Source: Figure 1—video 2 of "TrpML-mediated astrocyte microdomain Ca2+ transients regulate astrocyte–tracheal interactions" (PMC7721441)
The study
The authors express calcium sensors in Drosophila astrocytes and film calcium near the membrane of their fine processes, mostly in acutely dissected third-instar larval CNS, to learn how this signalling arises and what it does.

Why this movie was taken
It is the undissected counterpart of the dissected-CNS recordings. A wildtype, intact first-instar larva (24–32 h after egg laying; label "intact L1 larva") was sandwiched in halocarbon oil under a coverslip and filmed at once on a spinning disk confocal with a 40X oil objective. Astrocytes express membrane-tethered myr-GCaMP5a (alrm-Gal4 driver), shown in greyscale; brighter means higher calcium. The matching figure identifies the region as the ventral nerve cord. No drug treatment is mentioned. Single panel; printed clock runs from 0 to 186 s over 58 frames (about 3.3 s per frame if evenly spaced). No scale bar visible.

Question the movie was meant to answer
What does the astrocyte calcium signal do over time and space in an intact, undissected larva, and how does it compare with dissected preparations?

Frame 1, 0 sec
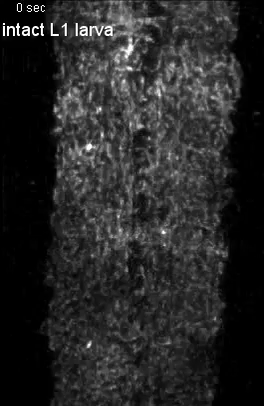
Astrocytes in the ventral nerve cord of an intact first-instar larva fill the neuropil with a dense mesh of fine, branching processes. In other work, larval astrocyte cell bodies sit at the neuropil edge and send processes inward among synapses, where they take up GABA and glutamate and respond to neuromodulators. Their calcium can rise across the whole cell or only in small patches of process, called microdomains. Because myr-GCaMP5a is tethered to the membrane, it favours calcium in these thin processes, where little cytosol is available to report from. Leaving the animal undissected keeps its nerves, tracheal air supply and hemolymph in place, so the movie tests whether local signals occur without dissection injury or artificial saline.

At the start, most of the mesh sits at a low, uneven signal on both sides of the midline, with no cord-wide rise. Dark gaps along the midline probably mark neuronal tracts, cell bodies or other structures that the processes go around. A few compact sites stand out, including a spot in one lateral neuropil, another farther back on the same side and a branched patch near the anterior midline. These may be active microdomains, but dense membrane or high reporter could look the same; only their rise and fall will tell.

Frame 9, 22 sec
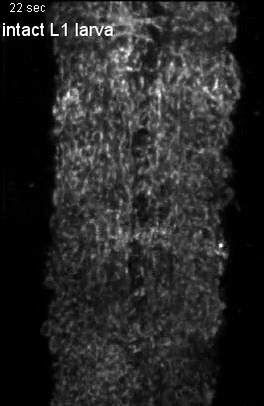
The astrocytes are switching calcium on and off in small patches of process, and different sites take turns. The compact spots in one lateral neuropil and farther back on the same side are still high at 8 s, weaken by 12 s and have largely merged into the mesh by 18 s. The anterior midline patch loses its peak by 8–12 s, but its stem flares again at 16 s. Because the surrounding mesh keeps its pattern, lost focus is an unlikely cause, so these sites were active microdomains rather than dense membrane.

Meanwhile, a process beside the anterior midline peaks at 12–16 s and partly subsides, and a patch at the midline about halfway along the cord flashes at 8–16 s. By 22 s, branched patches have strengthened in both anterior lateral neuropils; on one side a straight shaft with a short neighbouring branch has appeared where the mesh was low. A new point is lit at the cord's edge farther back. No wave links these sites, so each probably has its own brief calcium entry or store release, ended by pumps that clear calcium. Dissection is not needed to produce such signals, though what triggers them is not shown.

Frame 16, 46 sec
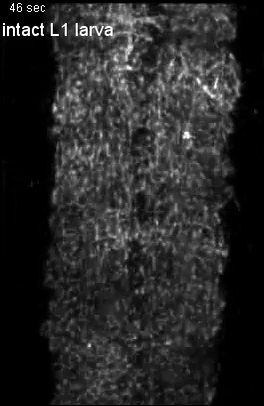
The astrocytes keep firing calcium in separate microdomains, and several sites fire more than once. The point at the cord's edge falls by 26 s, is bright again at 36–38 s and fades by 42–46 s. The posterior point that was bright at 0–8 s and then went quiet is clearly lit again from 38 s at the same place. The midline patch that flashed at 8–16 s returns at 36–42 s, and the anterior midline process rises at 26–28 s, drops by 36 s and is up again at 46 s. Returns to the same place suggest fixed spots of membrane that recharge within seconds to tens of seconds, perhaps because their channels recover or nearby activity triggers them again.

Elsewhere, one lateral neuropil lights a new microdomain between 38 and 42 s, slightly larger by 46 s but still confined. This fast rise fits a sudden opening of calcium channels, which could be in the plasma membrane or in internal stores. The branched process in one anterior lateral neuropil stays lit throughout. Because it was not lit before about 18 s, its persistence points to prolonged or repeated calcium entry or release rather than to dense membrane alone. Its opposite-side counterpart fades by 36 s.

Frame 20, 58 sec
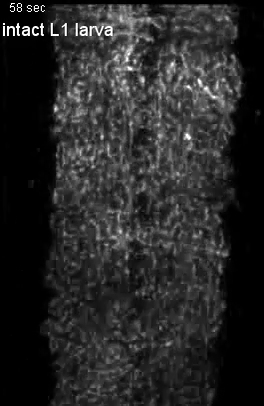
The astrocyte processes go on signalling in separate microdomains, each with its own time course. The anterior midline process climbs to a peak near 52 s and subsides by 58 s, while the small posterior point is fading at 48 s and gone by 52 s. Opposite changes in the same few seconds argue against one shared rise driving both. A separate point at the anterior midline comes on at 48 s.

In the anterior lateral neuropil, the main shaft of the branched process stays lit, but its short neighbouring branch weakens after 48 s and a new point appears on the shaft's other side at 56–58 s. If these belong to one cell, calcium is being controlled over very short stretches of membrane, probably by local channels and pumps.

The compact lateral microdomain is bright at 48 s, almost absent at 52 s and back by 56 s. The mesh around it keeps its brightness through the dip, so a rapid shut-off and refiring is more likely than a focus shift, although only one frame samples the gap. No wave or cord-wide rise appears.

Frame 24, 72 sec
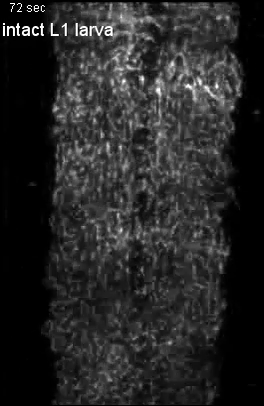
The astrocytes hand activity on to a new set of microdomains, with no wave or cord-wide rise. The compact lateral site has lost most of its calcium by 62 s, is back in the mesh by 68 s and stays quiet to 72 s while its neighbours remain sharp. This ending is therefore real shut-off, probably channel closure followed by pumping, rather than loss of focus.

The point at the anterior midline strengthens by 62 s, holds through 68 s and weakens by 72 s. In the anterior lateral neuropil, the short process beside the bright shaft is faint at 62 s, then flares along its length at 66–68 s and partly subsides. The shaft does not flare with it, which supports local control of calcium over short stretches, though the two may belong to different cells.

By 72 s a process across the midline from the fading point has lit up; it is the same process that peaked at 12–16 s, so this site too is reusable. The sequence could reflect shared neuronal input, but one such pairing may equally be chance.

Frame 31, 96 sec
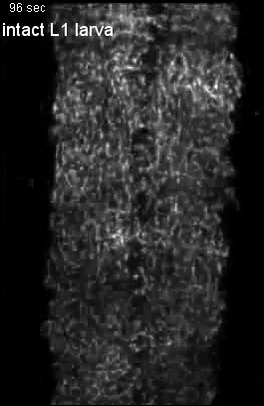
The astrocytes shift activity toward the middle of the cord while anterior sites shut down, still without a wave. Beside the midline, a short process is quiet at 82 s, already at its peak at 86 s, still strong at 88 s, smaller at 92 s and nearly spent by 96 s. Calcium therefore rose within 4 s and fell over about 10 s, shrinking in place. This fits a brief channel opening followed by pumping, with little spread along the process. A patch slightly farther back across the midline begins to brighten by 88 s and is still building at 96 s. Shared neuronal input could start both, but the slower rise and longer duration of the patch suggest that each site controls its own time course. Another site beside the midline flashes only at 92 s.

The anterior process lit at 72 s is quiet by 76 s, whereas the point across the midline recovers, persists to 82 s and fades by 86–88 s. The short process beside the anterior lateral shaft stays active to about 88 s and fades by 96 s, while the shaft itself remains lit and the short branch that had gone quiet by 62 s is active again.

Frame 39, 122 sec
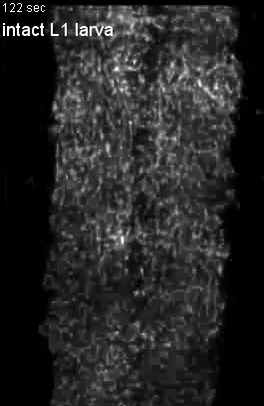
The astrocytes keep signalling in separate microdomains, which range from flashes of a few seconds to one lasting over half a minute. The patch beside the midline that began to brighten by 88 s is still active at 122 s, now concentrated in a compact spot. Because it brightened during the movie, dense membrane alone cannot explain it. Prolonged or repeated calcium entry or release probably outpaces the pumps there.

Several sites are reused. Across the midline, the short process that was nearly spent at 96 s is dark by 106 s, lights again at 116–118 s and is fading by 122 s. The compact lateral site that was active at 42–58 s flashes once more at 102 s, and the site that flashed at 92 s flashes again at 118 s. Returns after some 30–40 s, while neighbours follow other schedules, support local sites with their own triggers or recovery times.

A branched process beside the midline gap rises near 106 s, dips at 108 s and stays modestly lit afterwards. At the posterior limit of the field a bright site flickers at 102–112 s. The outer part of the anterior lateral shaft dims by 122 s, while a patch at the anterior midline has just come on. Still no wave or cord-wide rise appears.

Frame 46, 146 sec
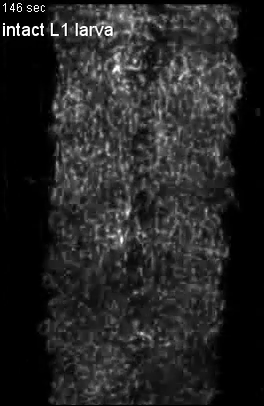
The astrocytes keep renewing calcium in separate microdomains, and the strongest of them is now a patch at the anterior midline that came on at 122 s, peaks near 136–138 s and is still bright at 146 s. A long-lasting signal farther back now appears to be repeated firing: the compact spot beside the midline weakens from 128 s, stays low to 138 s and is bright again at 142–146 s. Meanwhile, a point just ahead of it lights by 132 s, while the spot itself is low, so the two sites probably recharge and fire independently. The short process across the midline fires again at 132 s, its third time.

Posteriorly, a short process near the midline lights by 126 s, peaks around 136 s and is fading by 146 s. At the lateral edge of the neuropil, another site is quiet until 138 s, flares at 142 s and is nearly spent by 146 s. Such different durations suggest local differences in channel opening or pumping.

The anterior lateral shaft fades from its outer end first and merges into the mesh by 146 s, while nearby processes stay sharp. Having come on near 18–22 s, it carried raised calcium for about two minutes. No wave or cord-wide rise appears.

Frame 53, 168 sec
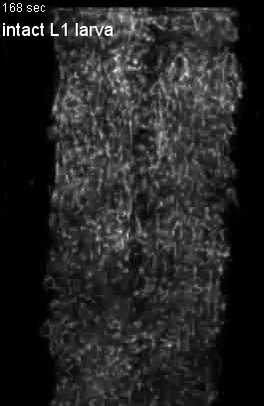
The astrocytes pass into a quieter spell as the most active microdomains switch off one after another. The compact spot beside the midline holds its calcium through 152 s, weakens by 156 s and has nearly merged into the mesh by 166 s, so this firing stayed strong for roughly 10–15 s before clearance by pumps probably overtook calcium entry or release. The anterior midline patch lit since 122 s declines more gradually and is weak by 168 s. A small point beside it, nearer the midline, brightens at 148–152 s and then dips, so the two neighbours follow separate time courses.

The posterior process near the midline brightens again at 148 s, and by 156 s its active stretch has lengthened and shifted slightly sideways. Calcium may have spread a short way along the membrane, or a neighbouring branch may have fired. It fades by 162–166 s without starting a wave.

By 168 s few sites stand out. A slight focus change may contribute, since some longitudinal processes look clearer, but the staggered endings fit independent local shut-off better than one shared cause.

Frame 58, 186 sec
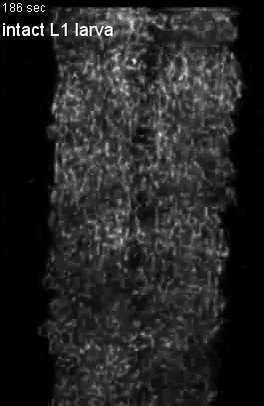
The astrocytes are still in their quieter spell, but the microdomain machinery keeps working. In the neuropil beside the midline, about midway along the cord, a compact site flares at 172 s, is much weaker at 176 s and is nearly gone by 178 s, while the surrounding processes keep their calcium low. Such a flash fits a brief channel opening, with pumps and diffusion clearing the small calcium load before it spreads.

The anterior midline patch stays weak and goes on declining. The separate small point beside it, which had brightened at 148–152 s and dipped, is bright again from 172 s and remains lit to the end. Two sites this close therefore keep independent schedules, one shutting off while the other recovers. A branched posterior process near the midline flickers modestly at 172–178 s.

Over three minutes, these intact-animal astrocytes show brief, sustained and recurring local signals but no cord-wide wave. Dissection is therefore not required for microdomains, which agrees with other work in undissected second-instar larvae, where membrane transients recurred in the same areas (PMC5348542). Whether their rate matches dissected preparations cannot be read from this animal alone, and the channel and trigger remain unidentified here.

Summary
Astrocyte processes in this intact ventral nerve cord raise calcium in small, separate microdomains, while most of the membrane mesh stays low. Each site probably opens its own calcium source, and pumps and diffusion then clear the load before it spreads far. Two compact sites lit at 0 s have faded by 18 s, and the posterior one fires again at 38–48 s. A lateral site lights at 38–42 s, is back in the mesh by 68 s and flashes again at 102 s. An anterior lateral shaft comes on near 18–22 s and stays active until it merges into the mesh by 146 s, so signals range from flashes to about two minutes.

Activity moves toward the middle of the cord from 86 s, where one short process fires at 86, 118 and 132 s, and a neighbouring patch fades and returns at 142–152 s. An anterior midline patch is the strongest site at 122–152 s, and a posterior process is active at about 126–158 s. Fewer sites are lit from 162 s, though one flashes at 172 s and a small point beside the fading anterior patch recovers. No wave or cord-wide rise appears.

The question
The movie clearly shows that microdomain signals occur without dissection. The surrounding mesh largely kept its pattern and sharpness, which argues against focus loss as the general cause. Signals stay local, vary in duration and often recur in place. No region of the cord rose more than about 15% above its usual level, and the slow overall drift was only a few percent. The same test does pick up a broad rise in the study's movie in which hydrogen peroxide is added.

The comparison is only partly answered. The study's dissected third-instar recording shows the same kind of signal: scattered small patches, no cord-wide wave, and, measured the same way, brief events lasting about 5 s at half height in both, although frames 3.3 s apart cannot resolve shorter ones. Rates and sizes cannot be compared fairly, because age, contrast, noise and scale differ and each is one animal. Earlier work reported transients averaging 3.7 s in undissected second-instar larvae but rarely saw them after dissection, and suspected injury (PMC5348542), so dissection may matter for how often they occur. Three minutes without a wave cannot exclude rare ones.

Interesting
1. Sites refire. Events return to the same place, at least 15 s apart, about eight times more often than if their positions were scattered at random (20 pairs against 2.5 expected), although some pairs may come from one long, fluctuating signal. Fixed channel clusters or recurring local input could explain this; separated zones of calcium entry and removal have been proposed (PMC5348542). I am confident of recurrence, but not of its cause. Labelling channels or synapses in longer recordings would test it.

2. Durations differ widely, from seconds to about two minutes, even between neighbours: at the anterior midline one site shut off as the next recovered. Channel type, pump density or repeated input may differ between sites. I am moderately confident, since slight focus drift could distort long events. Fast volumetric imaging with a calcium-insensitive membrane marker, plus pump or channel knockdown, would test it.

3. Active sites show no consistent left–right pairing, and no cord-wide rise appears. In other work, neuromodulators linked to behaviour drive broad astrocyte calcium rises; here, confinement may suppress that drive. This is a guess. Imaging neurons and astrocytes together, in confined and moving larvae, would test it.

